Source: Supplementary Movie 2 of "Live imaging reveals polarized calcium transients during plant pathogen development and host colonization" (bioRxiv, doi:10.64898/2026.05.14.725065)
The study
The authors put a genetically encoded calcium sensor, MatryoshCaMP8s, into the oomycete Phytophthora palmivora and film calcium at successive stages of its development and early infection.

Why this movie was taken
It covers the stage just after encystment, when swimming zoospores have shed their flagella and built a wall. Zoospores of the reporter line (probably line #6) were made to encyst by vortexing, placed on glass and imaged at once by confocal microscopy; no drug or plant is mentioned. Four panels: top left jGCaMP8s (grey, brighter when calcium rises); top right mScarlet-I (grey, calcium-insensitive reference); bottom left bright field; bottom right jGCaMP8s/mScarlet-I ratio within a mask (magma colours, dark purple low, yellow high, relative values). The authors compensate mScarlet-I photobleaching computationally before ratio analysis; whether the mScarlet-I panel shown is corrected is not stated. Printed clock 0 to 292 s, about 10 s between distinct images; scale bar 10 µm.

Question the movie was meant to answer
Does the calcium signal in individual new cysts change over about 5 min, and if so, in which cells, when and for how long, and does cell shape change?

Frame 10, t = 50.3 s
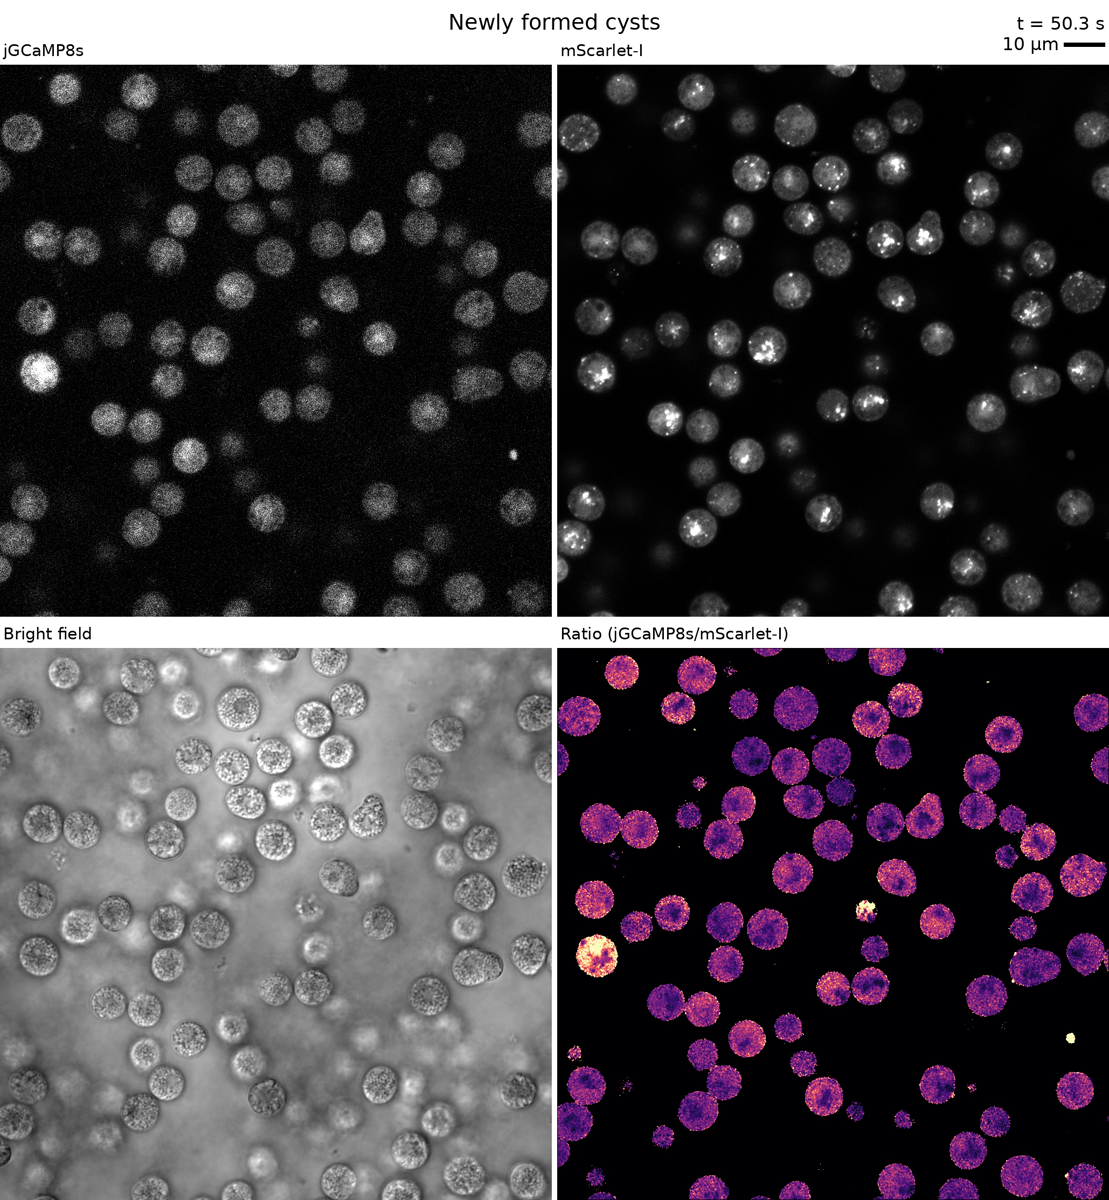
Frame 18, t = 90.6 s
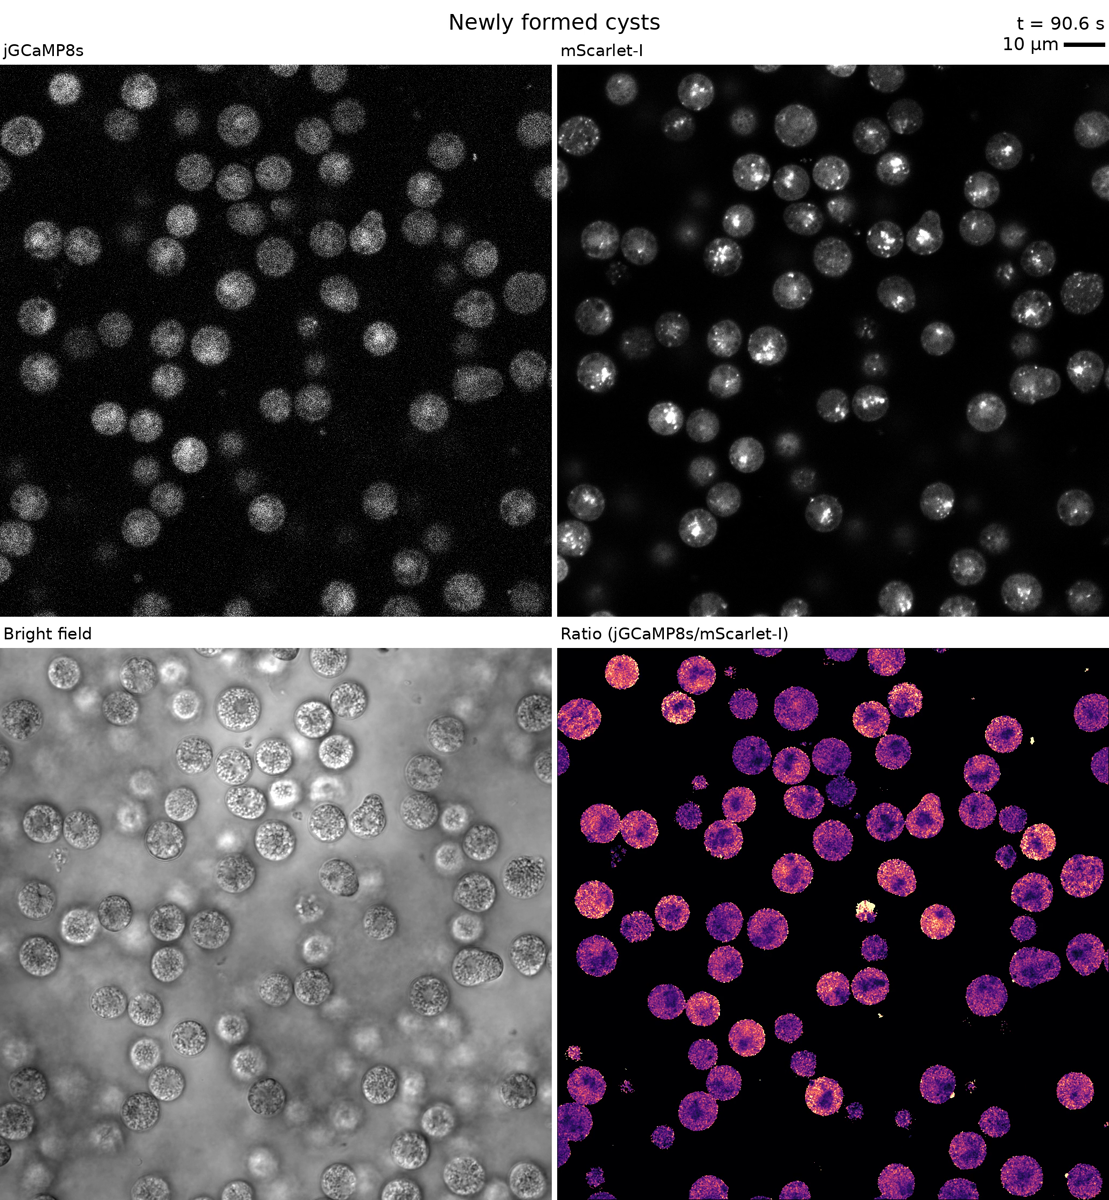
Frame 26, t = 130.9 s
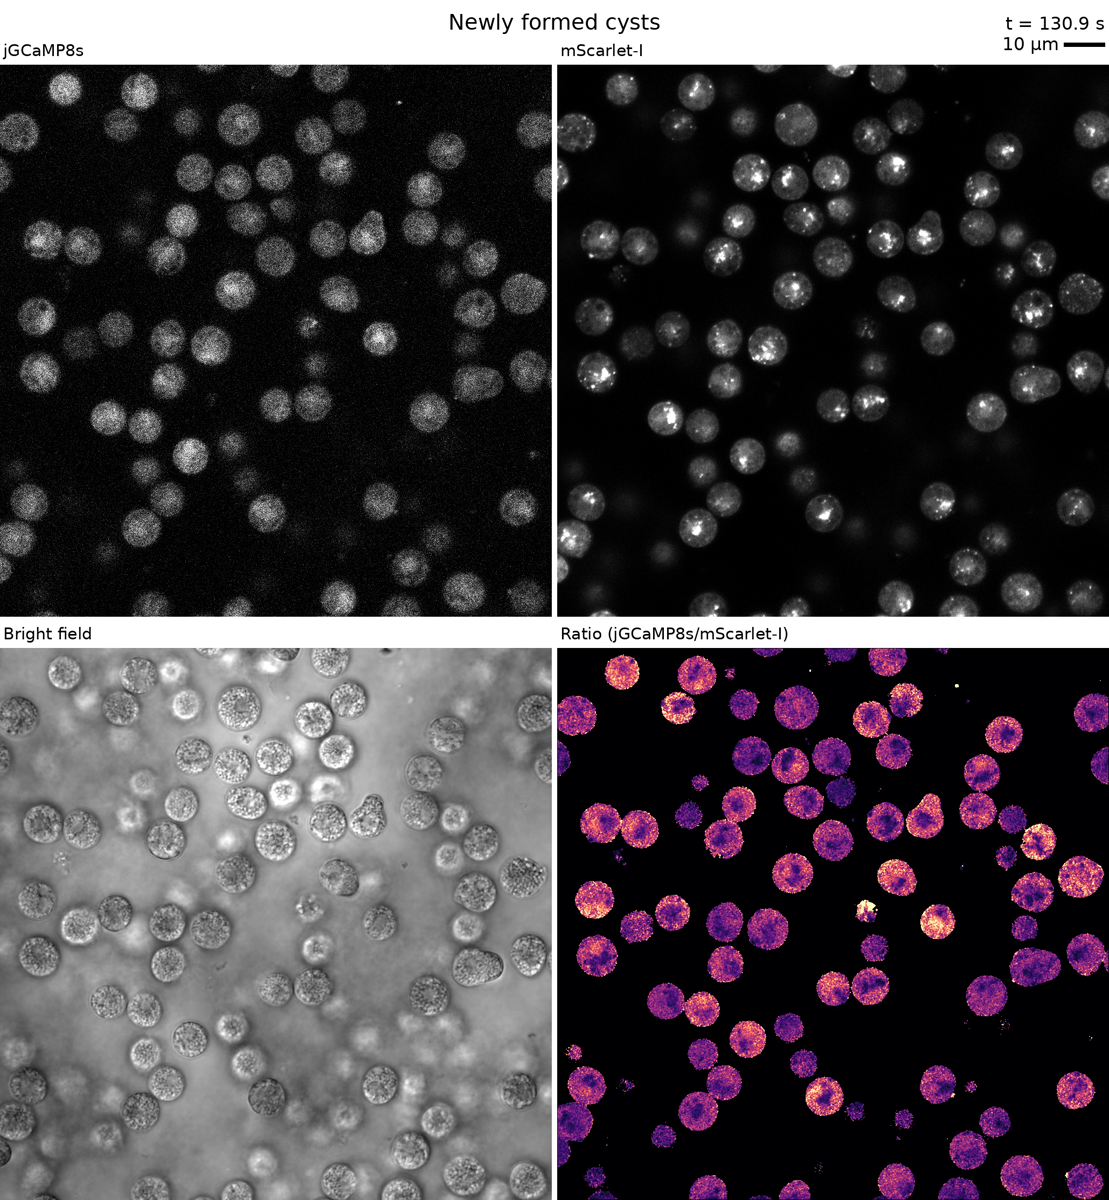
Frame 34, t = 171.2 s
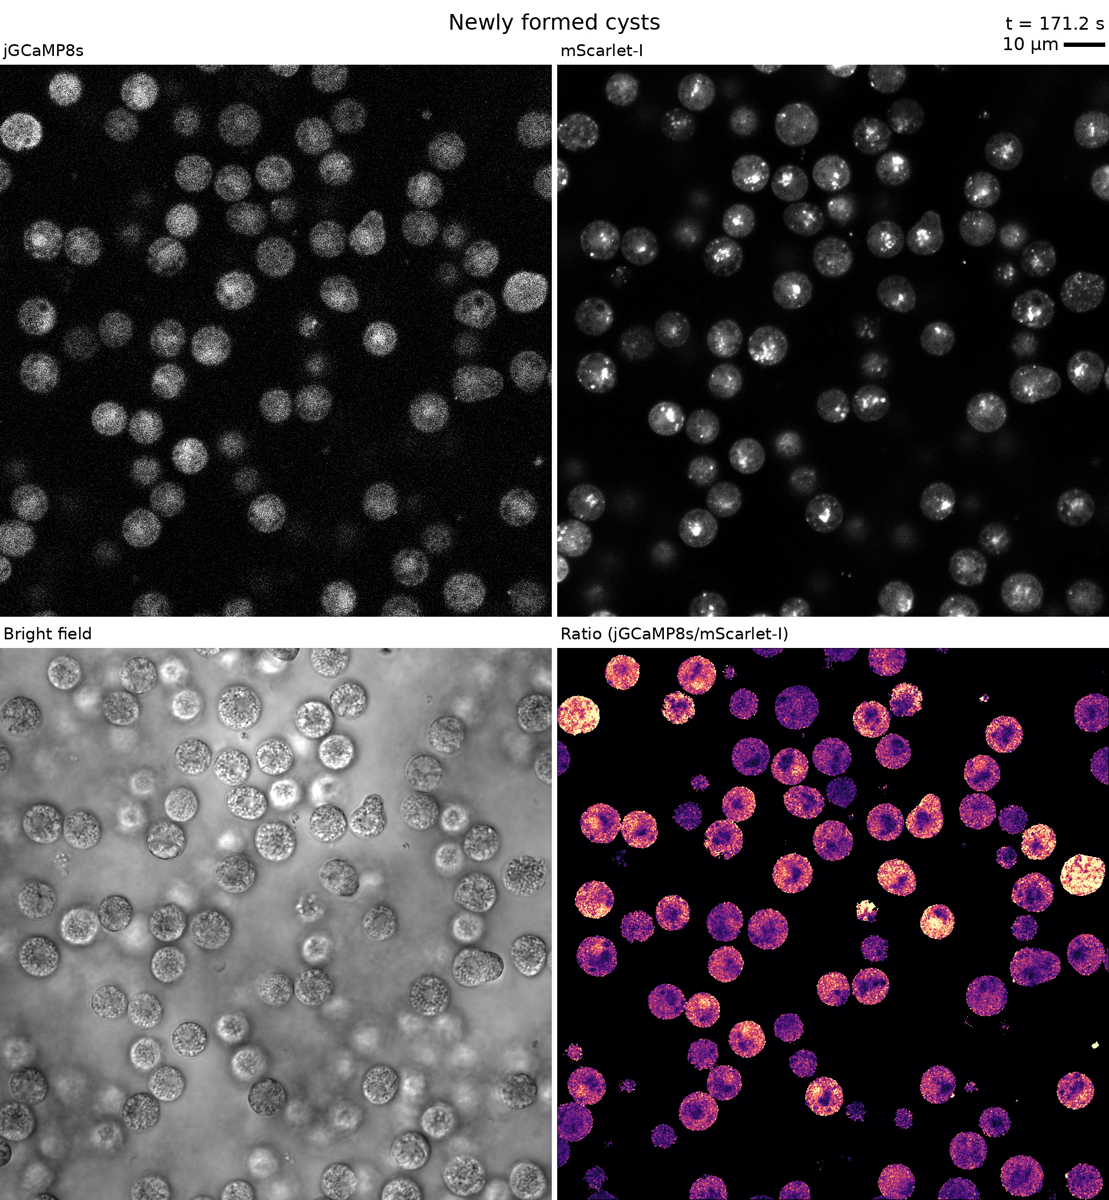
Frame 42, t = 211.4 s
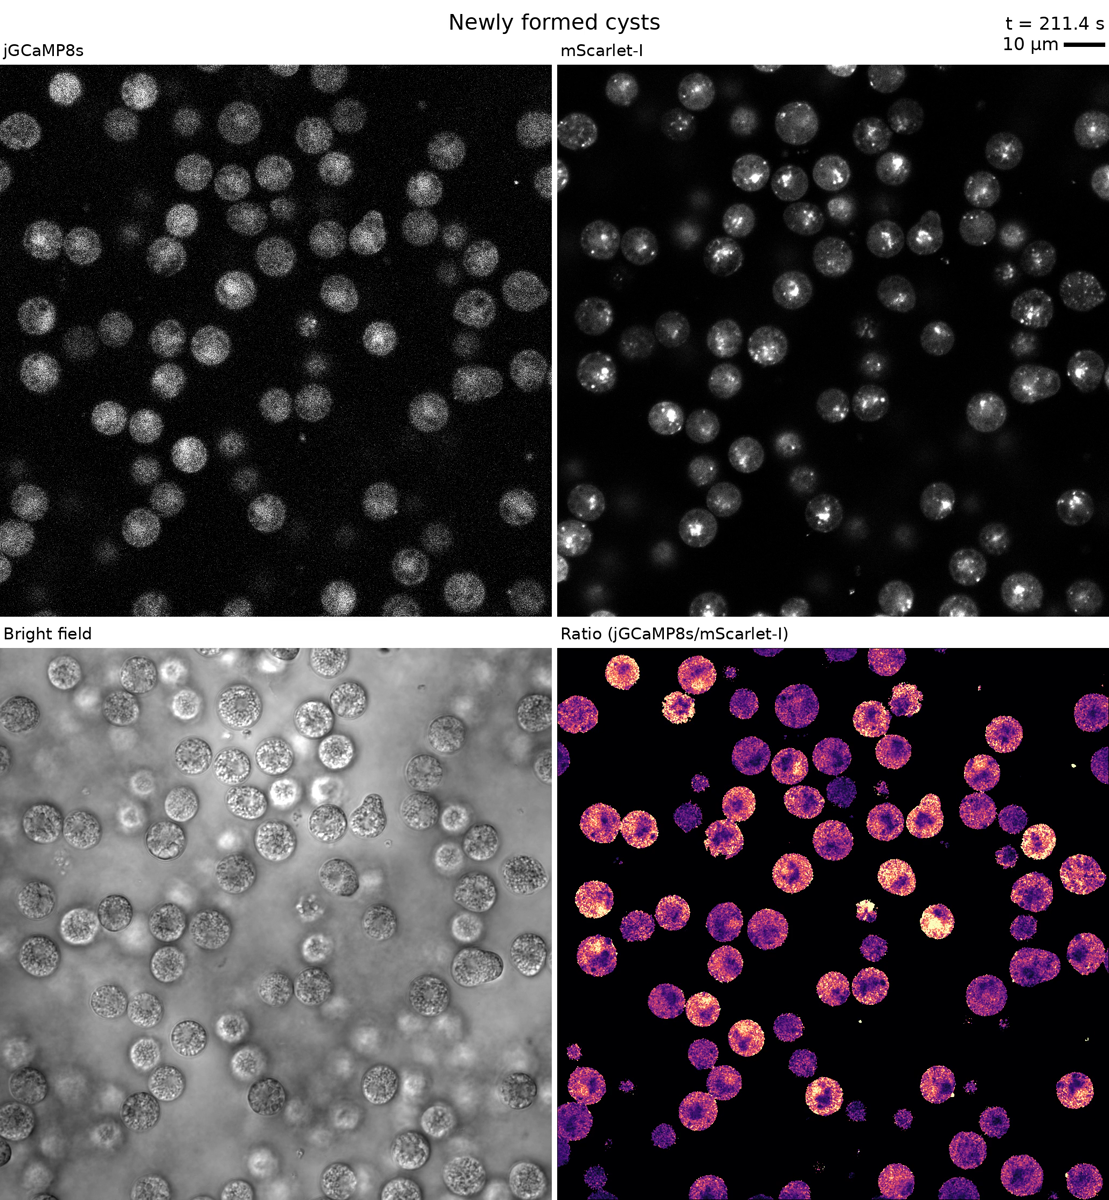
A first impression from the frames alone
One cyst moves from repeated calcium spikes to a sustained raised state. Seen: the ratio peaks near 20, 40, 70, 120, 151, 171, 191 and 221 s, with deep recoveries until 211 s. From 221 s it only dips slightly and stays raised to 292 s. Its jGCaMP8s stays about 45% above early rest while mScarlet-I is steady, so reference fading does not explain the plateau. Known: calcium oscillators in other cells can pass from spiking to a plateau when influx rises or extrusion slows. Inference: this cyst may be crossing such a threshold, either on the way to a developmental step or because it is failing. It is one cell, cut by the edge of the field.

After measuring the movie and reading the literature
Restless spore keeps pulsing calcium; plateau is unproven
One of 54 measured spores in a field of newly formed Phytophthora cysts pulses calcium repeatedly while it rocks and changes shape, but its apparent final calcium plateau is mostly a lack of dips on top of a signal drift shared by all cells.

First, what cannot be tested: the film has no wall stain, flagellar marker, viability dye or calcium block, lasts 292 s and samples every 10 s. Cell stage, cause and mechanism are inference.

The spiking is real. Re-segmented in each of 30 distinct images, this cell's jGCaMP8s shows eight whole-cell peaks between 20 and 222 s, with returns to 50-60 units between many of them until 211 s, while mScarlet-I changes only a few per cent between images. Of 54 measured cells, four have large transients (10, 13, 37, 50), and only this one pulses so often.

The plateau is weaker than described. mScarlet-I in this cell falls 18%, so it is not steady; quiet cysts brighten 16% in jGCaMP8s and climb 40% in ratio. After removing the common jGCaMP8s drift, the final 70 s lies 7% above all earlier images and 32% above the earlier troughs. Eight successive images without a trough remain. Low variance supports something unusual (scan p=0.019), absence of troughs does not (scan p=0.15), and a five-image run had already come and gone. Fast spiking sampled at 10 s could look the same. A switch of regime is not shown.

The cell is not cut by the edge. It rocks and turns in place and has a point that comes and goes, then persists after about 170 s. It is the most restless of 54 cells by two measures; cell 13, which has one clear transient, is second. Flow is unlikely, since 9 of 11 side-edge cells and their nearest neighbours are still. I infer, at about even odds, that these two cells are incompletely encysted or unattached.

Several measurements oppose a general link. Restlessness does not predict transients across cells (p 0.089; 0.27 without the spikers), the next most restless cells are quiet, two still cysts spike, movement does not track calcium within the cell, and only 3 of 14 cells without a bright central body spike. The claim covers two cells in one film.

The preprint, the nearest work, reports bursts in two of 45 cysts, my cells 10 and 50 by timing, without morphological change. Cells 37 and 13 are undescribed but seem to be plotted as grey dots in Fig. 5b (inferred). The authors exclude points from about 200 s, hence the whole plateau. Spikes and raised states in single cells are known in Candida and HEK293.

Decisive test: image freshly vortexed zoospores at 1 s or faster with wall, flagellar and death markers, and ask whether spiking stops as the wall forms.

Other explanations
1. True switch from spiking to a sustained raised state (about 15%). For: 8 trough-free images, low variance (scan p 0.019). Against: small rise after drift, earlier reversible run, film ends at 292 s, scan p=0.15.
2. Faster spiking aliased at 10 s into a seeming plateau (about 20%, part of explanation 1 above). For: spikes are often 1-2 images wide; the authors give about 10 s bursts in C2. Against: small late scatter. Not decidable here.
3. Bleaching or focus artefact. Explains the common ratio rise (+40% in quiet cells), not the spikes. Acceptor bleaching relieving energy transfer to mScarlet-I could add to the common jGCaMP8s rise, but late G and R correlate positively across cells (rho 0.58), against it as the main cause.
4. Failing cell (about 10%). For: persistent point, granular contents. Against: stable area (1318-1448 px), no mScarlet-I loss beyond the common fade, movement to the end. Untested without a death dye.
5. Early germination (about 5%). For: a one-sided point after about 170 s. Against: it rounds up earlier, no tube forms, right/left jGCaMP8s 0.86-1.17 with no clear tip focus.

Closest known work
Nearest: the source preprint 10.64898/2026.05.14.725065 (opened): same film, isolated bursts in 2 of 45 still cysts; ionophore raises calcium and triggers encystment. Left as new: 1 moving, shape-changing cell with repeated spikes and 1 restless cell with one transient, neither described.
PMC10653887 (opened, passages): Candida albicans GCaMP; spontaneous 5-6 s spikes and stress-linked sustained rises, with influx above removal as the model. Same: single-cell spikes and raised states. Differs: fungus, stress-induced.
PMC12341962 (opened, passages): HEK293 cells change from fast to broad spikes in one trace, and plateaus occur. Same: change of oscillation form in one cell. Differs: stimulated mammalian cells, long recordings.
PMC3869178 (opened, passages): wall-less zoospores, secretion at encystment, calcium or mechanical triggers; no calcium traces in passages read.
PMC7718214 (opened, passages): zoospores lack a wall and lose flagella before walling; no calcium traces in passages read.
PMC7617832 (abstract in search only): GCaMP transients in Aspergillus conidia and germlings.

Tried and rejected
Saturation (none in this cell's jGCaMP8s); edge cropping (cell effectively whole); fixed-mask movement artefact (spikes persist with per-image segmentation); detrending by quiet cells (removes most of the plateau height); plateau permutation tests (mixed: p 0.0006 for a window chosen after seeing the data, 0.015 simple count, 0.019 scanned SD, 0.15 scanned minimum, 0.24 longest run); movement versus calcium in the cell (rho -0.09); restlessness versus transients across cells (p 0.089, and 0.27 without spikers); missing central body as a marker (3 of 14 such cells spike; index of spikers against others p 0.24); outline versus calcium (eccentricity rho 0.37, p 0.046, uncorrected and confounded by time; max/mean radius p 0.11); calcium gradient toward the point (none clear); regular period (weak, 0.34 at 50 s); larger cells spike (p 0.012 with 3 whole spikers, too few); edge flow (9 of 11 side-edge cells still). Literature search covered open abstracts only and found no older zoospore calcium imaging, so absence in print is not established.

